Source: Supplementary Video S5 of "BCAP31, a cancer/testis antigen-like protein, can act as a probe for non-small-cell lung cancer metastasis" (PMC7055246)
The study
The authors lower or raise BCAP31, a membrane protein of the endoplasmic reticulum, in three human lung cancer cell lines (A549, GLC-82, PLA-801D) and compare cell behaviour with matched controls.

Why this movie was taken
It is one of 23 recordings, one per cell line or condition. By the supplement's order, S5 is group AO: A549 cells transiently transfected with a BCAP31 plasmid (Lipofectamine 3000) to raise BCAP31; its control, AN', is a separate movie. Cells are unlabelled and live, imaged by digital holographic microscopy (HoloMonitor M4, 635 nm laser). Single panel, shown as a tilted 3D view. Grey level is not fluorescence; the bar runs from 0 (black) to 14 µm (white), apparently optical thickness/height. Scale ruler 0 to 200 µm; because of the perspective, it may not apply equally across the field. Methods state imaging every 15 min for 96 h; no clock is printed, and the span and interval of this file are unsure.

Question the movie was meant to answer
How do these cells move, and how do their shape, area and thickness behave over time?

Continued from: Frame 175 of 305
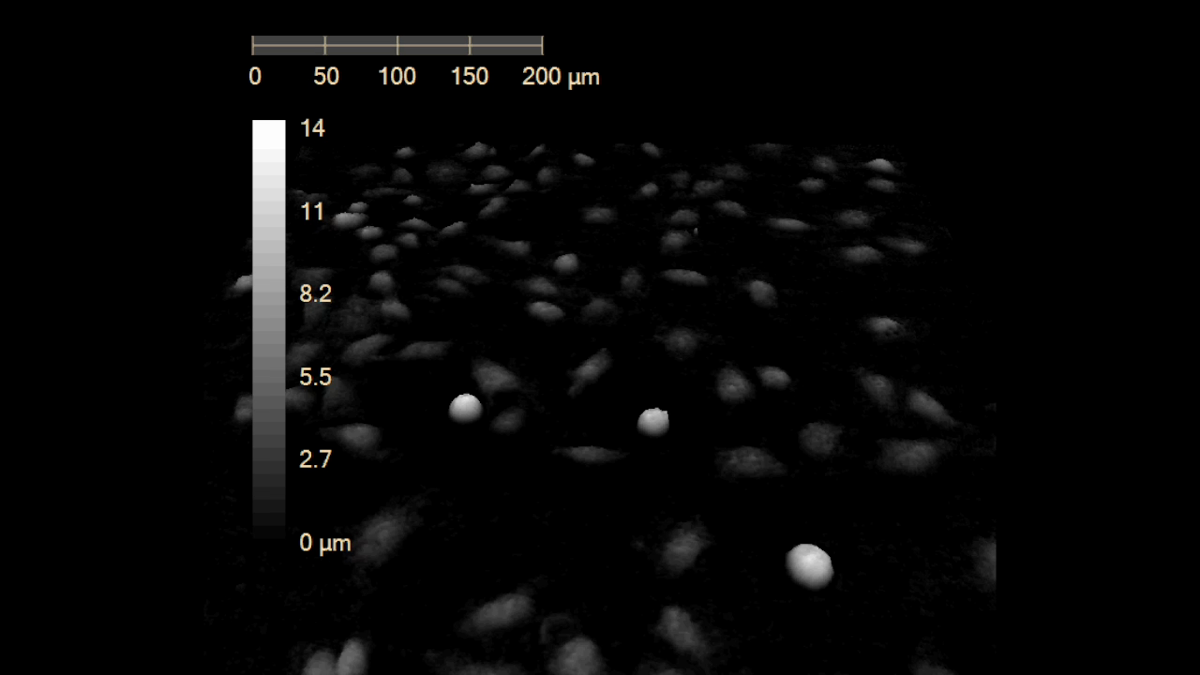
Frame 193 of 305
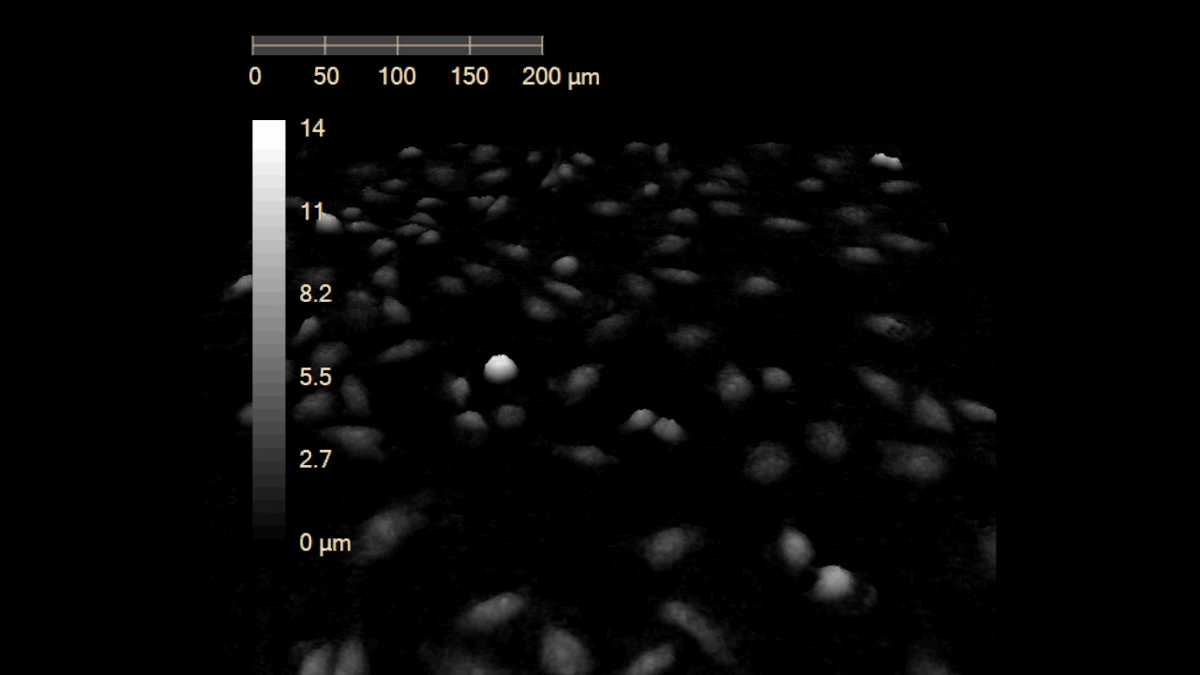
All three rounded cells finish mitosis, ruling out detachment or early death. Each appears as two bodies at the same step, though the distinct images are too widely spaced to time furrow ingression. The foreground daughters first stay joined at a narrow waist, probably an intercellular bridge left by the contractile ring, then draw apart; final abscission cannot be resolved. One becomes lower and oval, while the other stays thick but extends a very thin skirt away from its sister, probably an early lamella pulling the pair apart. The left mid-field daughters flatten soonest. In the middle pair, one flattens before the other, and both are low by the end.

The elongated neighbour beside the left pair rounds up abruptly and stays thick, probably entering mitosis. A far-edge cell also rounds, then broadens with a notched top, possibly dividing. In the cell with marginal pits, they spread across a flatter body that remains attached, so they still bring no visible loss of adhesion.

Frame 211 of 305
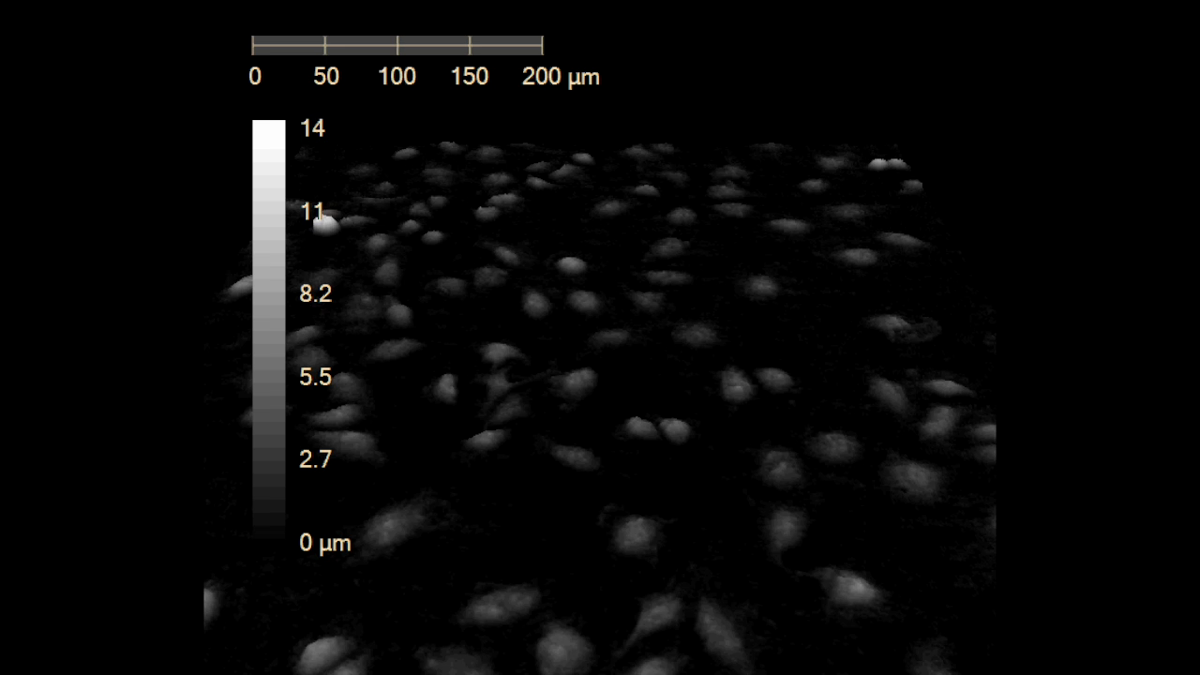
The two foreground daughters return to the spread state while their contact is lost and remade. The thick one's skirt shrinks while it is still thick, just as a clear gap opens from its sister, so my earlier idea that this lamella was pulling the pair apart is weakened. It then lowers and elongates toward its sister, whose drawn-out tail comes up against it. By the end both are low and a thin curved strand spans the gap, probably stretched from this renewed contact or from the tail rather than the original intercellular bridge.

The rounded mid-field cell divides, confirming mitosis. Its daughters flatten quickly, and one sends a long, thin process toward a neighbour, probably an actin-driven protrusion. The notched far-edge cell also splits, but its daughters are still thick, so adhesion again recovers at different rates. A thick cell at the left of the back row becomes taller and rounder, probably entering mitosis.

The pitted cell's thick body now sits beside a lacy thin margin; thin-lamella gaps or peripheral vacuoles could explain it, and the cell remains attached.

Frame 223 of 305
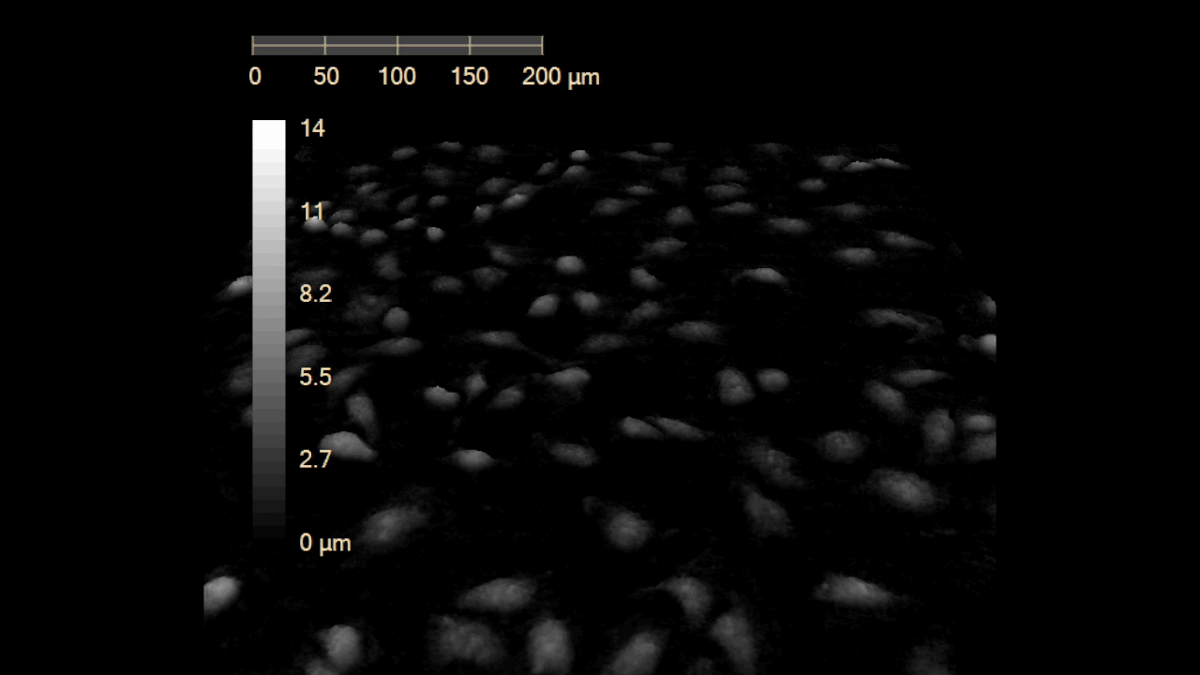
Recently divided cells finish returning to the spread state, so most of the population is low and attached by the end. The thick far-edge daughters flatten into thin, elongated cells, and the mid-field pair lowers and stretches while staying in contact, as expected when cortical tension relaxes and adhesions re-form. The tall back-row cell becomes lumpy, possibly two abutting bodies, then gives way to lower cells; this favours mitosis, although no clear furrow is resolved.

Links between cells are made and broken. The thin strand between the foreground daughters disappears and they move farther apart, favouring a stretched tail or brief contact. The long mid-field process also withdraws, but by the end a different cell in that group has elongated and trails a long thin tail that reaches the same neighbour, so one link replaces another as the cells rearrange.

In the left group, one flat cell contracts into a thick dome as its neighbour elongates beside it. Early mitotic rounding is possible, but so is motile contraction. The pitted cell stretches and its distinct pits fade, while its thin lacy margin persists as a hook around a notch now open to the outside. That fits a thin lamella opening and withdrawing unevenly better than progressive vacuolation.

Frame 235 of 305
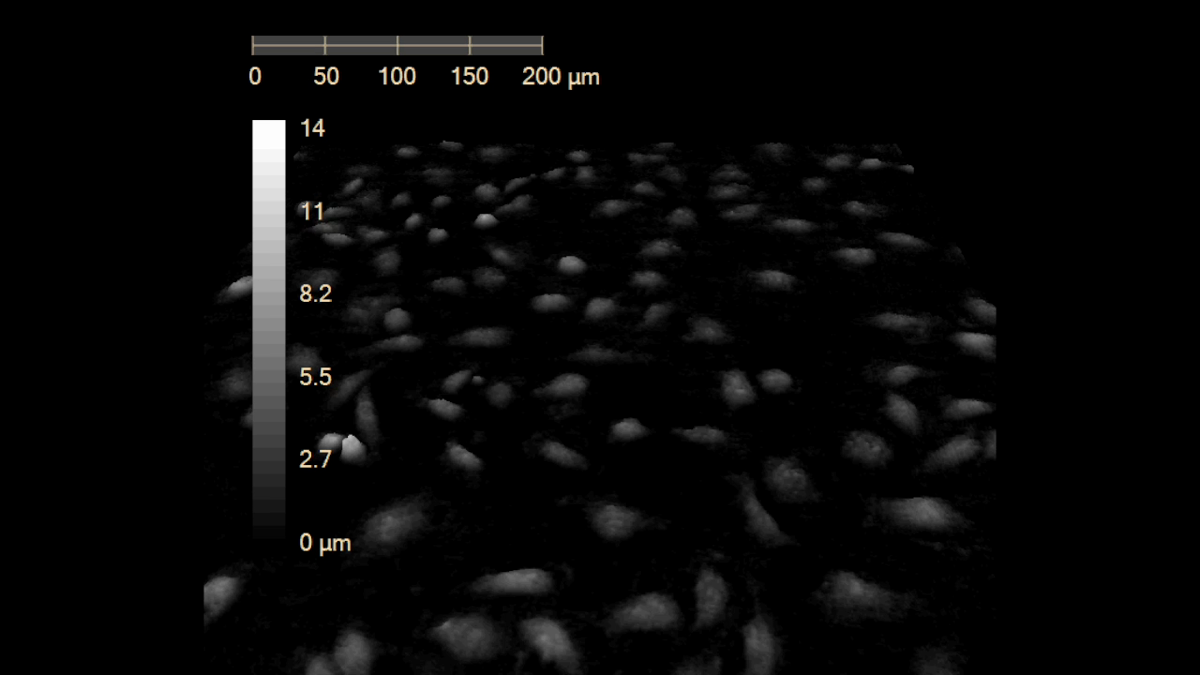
The contracted cell in the left group was preparing to divide: it rounds up to near the top of the scale, stays compact, then becomes two abutting thick bodies by the end. This settles the earlier choice in favour of mitosis over motile contraction, although its daughters have not yet re-spread. In the back row, another cell becomes compact and thicker late, probably entering mitosis.

Elsewhere, low cells rearrange by crawling. The mid-field pair that had kept its contact parts, so that adhesion was also temporary. The long thin tail that reached a mid-field neighbour at the start is gone by the middle of the interval, and its owner gathers into a low oval, as expected when a rear or side attachment releases. Toward the foreground, one broad cell narrows into a spindle while its pitted neighbour draws in its thin margins and becomes rounder. Its thickness stays low, so this looks like motile reshaping rather than mitotic rounding. The pitted cells remain attached.

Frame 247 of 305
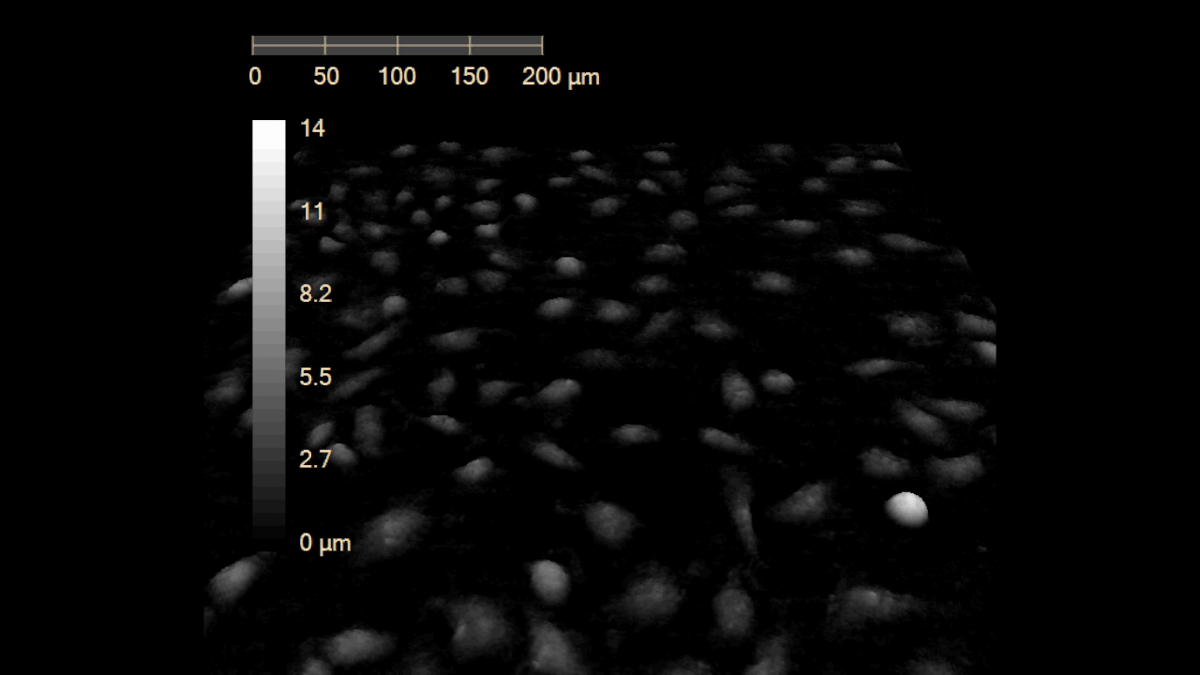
A broad, low cell near the right-hand group rounds up, probably entering mitosis. It first lengthens and turns while still spread, then in the last step becomes a smooth, compact dome near the top of the scale, with its spread margins gone. Such pre-rounding elongation is known in other cultured cells, but here it may just be crawling; detachment also remains possible until it divides or re-spreads. A foreground cell shortens more gradually into an oval of intermediate thickness, so it may be rounding too.

The left group's daughters flatten and separate within the interval, showing that adhesion returns promptly there. The back-row cell I thought was entering mitosis is lower again without a visible furrow; an unseen division or a transient contraction would fit, so that reading is weaker.

The two pitted cells reshape, one tapering and the other becoming notched, then oval, and their pits become indistinct. Both remain attached, again suggesting reversible changes rather than progressive damage.

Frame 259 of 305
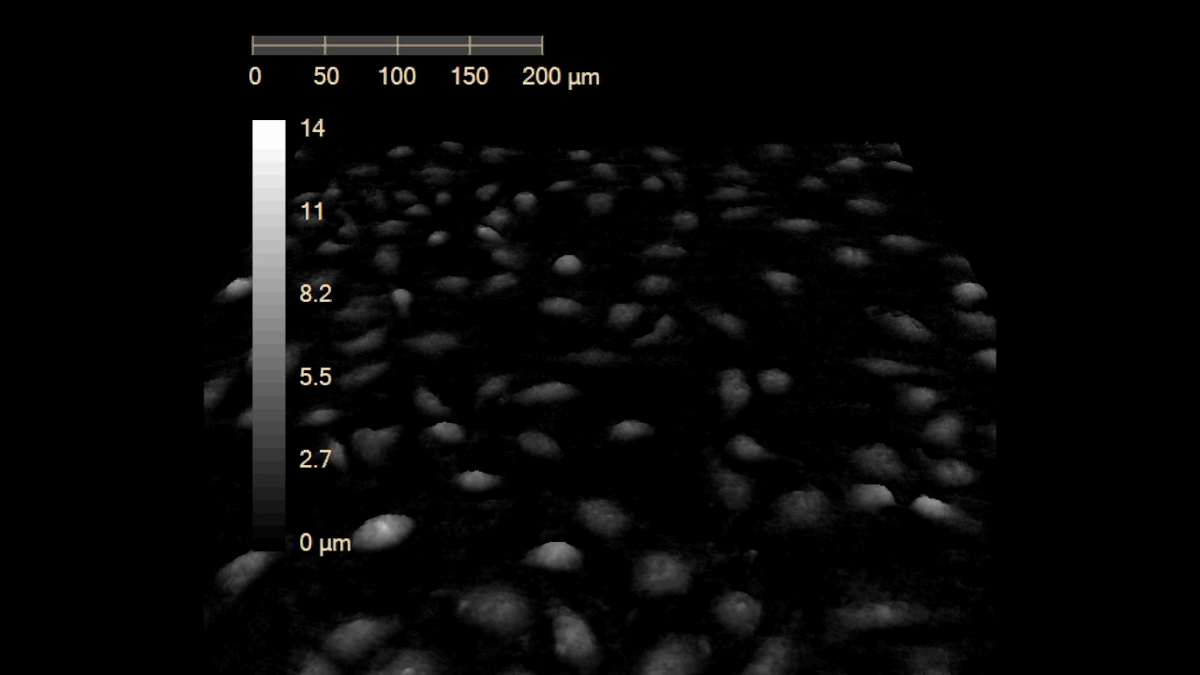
The rounded cell beside the right-hand group completes mitosis, ruling out detachment. It first lengthens along one axis and a shallow cleft marks its top, consistent with anaphase elongation and early furrowing by the contractile ring. By the end two daughters lie apart with a gap between them. Both are already lower than the mother, and one has a thin margin trailing away from its sister, so adhesion is returning while they separate.

A broad foreground cell on the left draws in its margins and thickens in the last step, perhaps entering mitosis, although motile contraction could look the same. The oval cell I suspected of rounding instead widens with low edges, weakening that reading.

The spindle-shaped cell withdraws its long tail and ends as a low oval, as expected when rear adhesions release and actomyosin pulls in the trailing end. The elongated pair in the right-hand group also shortens and moves apart, so its side-by-side contact was temporary.

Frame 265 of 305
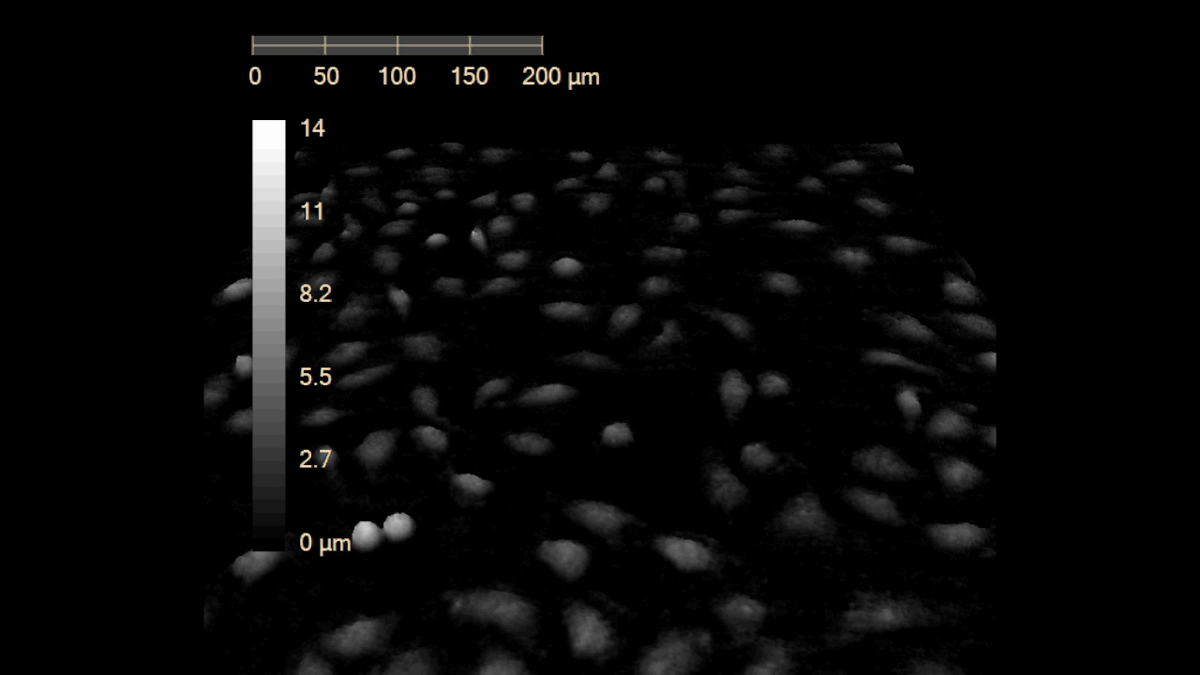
The broad left foreground cell completes mitosis, so its late thickening was preparation for division, not motile contraction. It ends as two compact, nearly spherical daughters still touching, both thicker than the mother was at the start. The round stage and furrow fall between the distinct images, so neither can be timed. Cortical tension is probably still high in both daughters, and adhesions have yet to re-form.

The right-hand group's daughters are a step further on: both have flattened into low ovals and moved apart, with the thin trailing margin gone. A broad neighbour becomes triangular, its tip pointing toward the nearer daughter, probably a protrusion into the freed space.

Other attached cells gather in without fully rounding: one mid-field cell becomes compact, another near the right-hand group narrows, and a foreground cell thickens as it elongates. Crawling or early mitotic rounding could explain these. In the back row, a cell becomes narrow and sharply peaked; contraction or rounding is possible, but phase error may exaggerate its height.

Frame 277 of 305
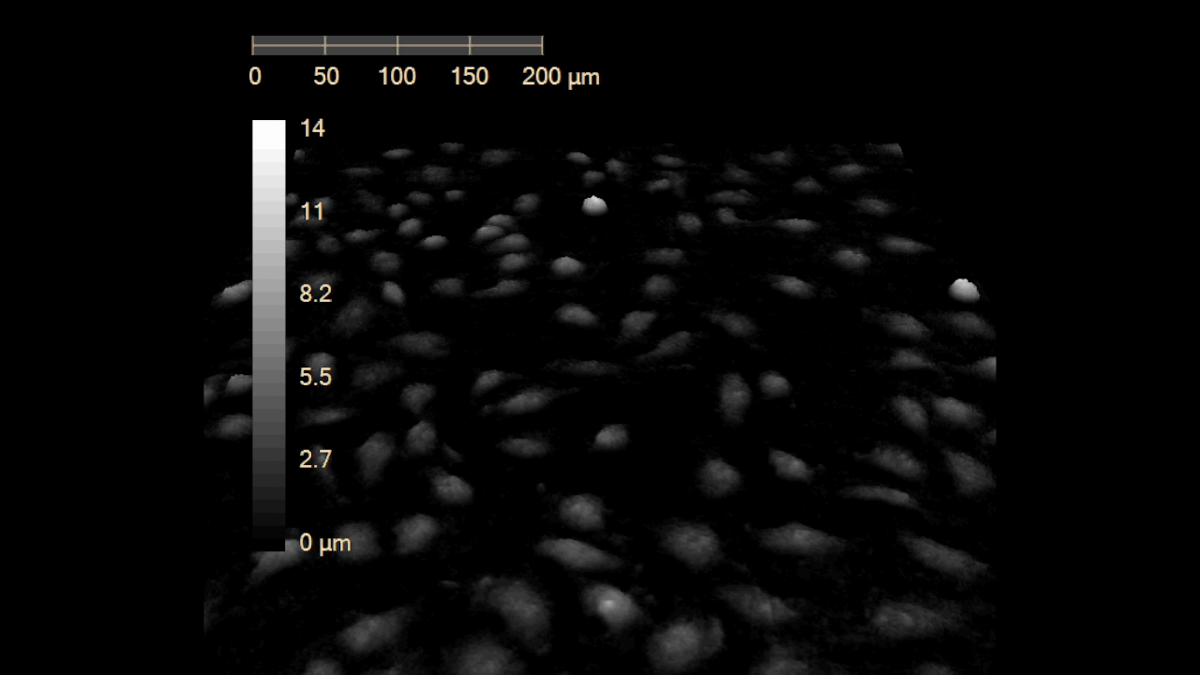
The left foreground daughters complete their return to the spread state. From near-spheres they become low teardrops whose tapered ends meet in a thin strand, probably a stretched intercellular bridge or paired tails. By the end the strand is gone and both are low, separate ovals, as expected when cortical tension falls and the daughters crawl apart; abscission itself is not resolved.

Two attached cells, one in the back row and one at the right edge, are low until the last step, then become compact and near the top of the scale, probably entering mitosis. A foreground cell thickens more gradually but keeps low margins, so contraction is still possible.

The earlier mitotic candidates mostly weaken: the mid-field compact cell stays only moderately thick, and both the narrowed cell and the elongated foreground cell spread lower. The triangular cell loses its tip, so that protrusion was temporary. The peaked back-row cell gives way to low, crowded bodies; an unseen division or simple flattening could explain this.

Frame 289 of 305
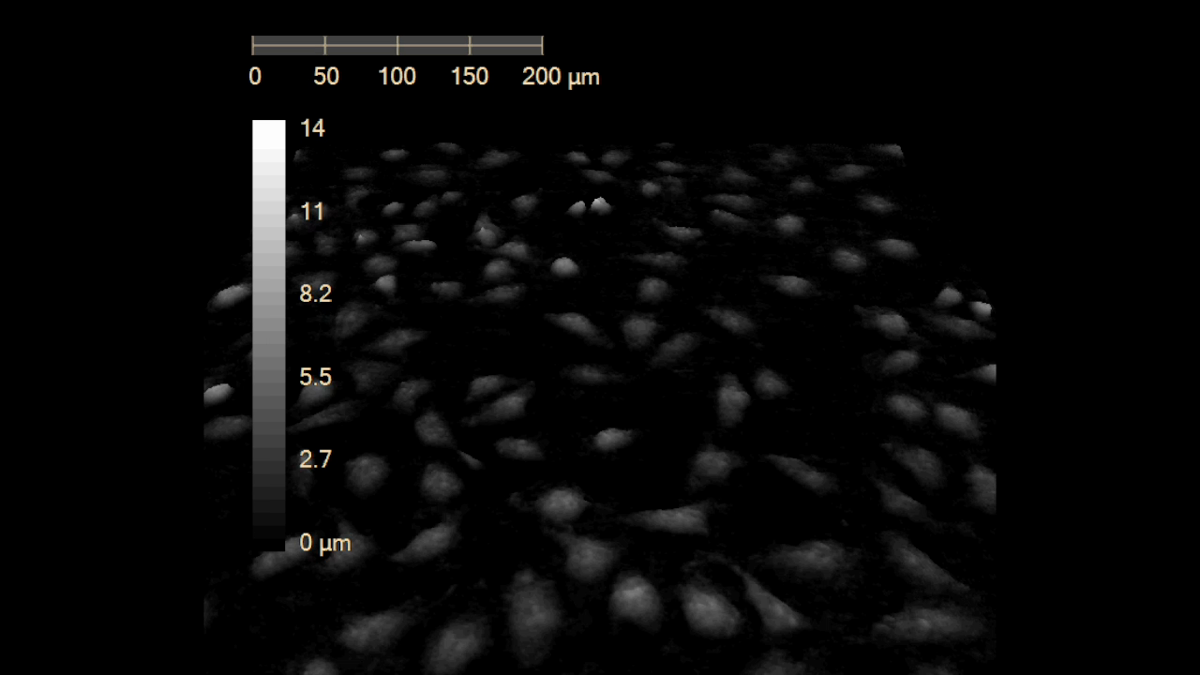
Both cells that rounded up at the end of the last interval complete mitosis, ruling out detachment, but on different schedules. The right-edge cell divides first, and its daughters are already lower and separated by the end. The back-row cell stays round longer, probably still in spindle assembly or chromosome alignment, then becomes two thick daughters with a narrow gap between them. A cropped left-edge cell becomes compact and thicker late, perhaps also entering mitosis.

The thick foreground cell loses its central peak and ends as a lower, smooth oval without dividing, weakening mitotic entry in favour of transient contraction.

Other cells repolarise. A broad foreground cell draws into a wedge with a long thin tail, and a neighbour farther right narrows into a spindle, as expected when protrusion and rear contraction become asymmetric. Two foreground cells come close as one extends a tapered tip, then gathers into a rounder body, probably a brief contact. A thin strip on the left joins a cell body by the end, so it was probably that cell's process rather than debris.

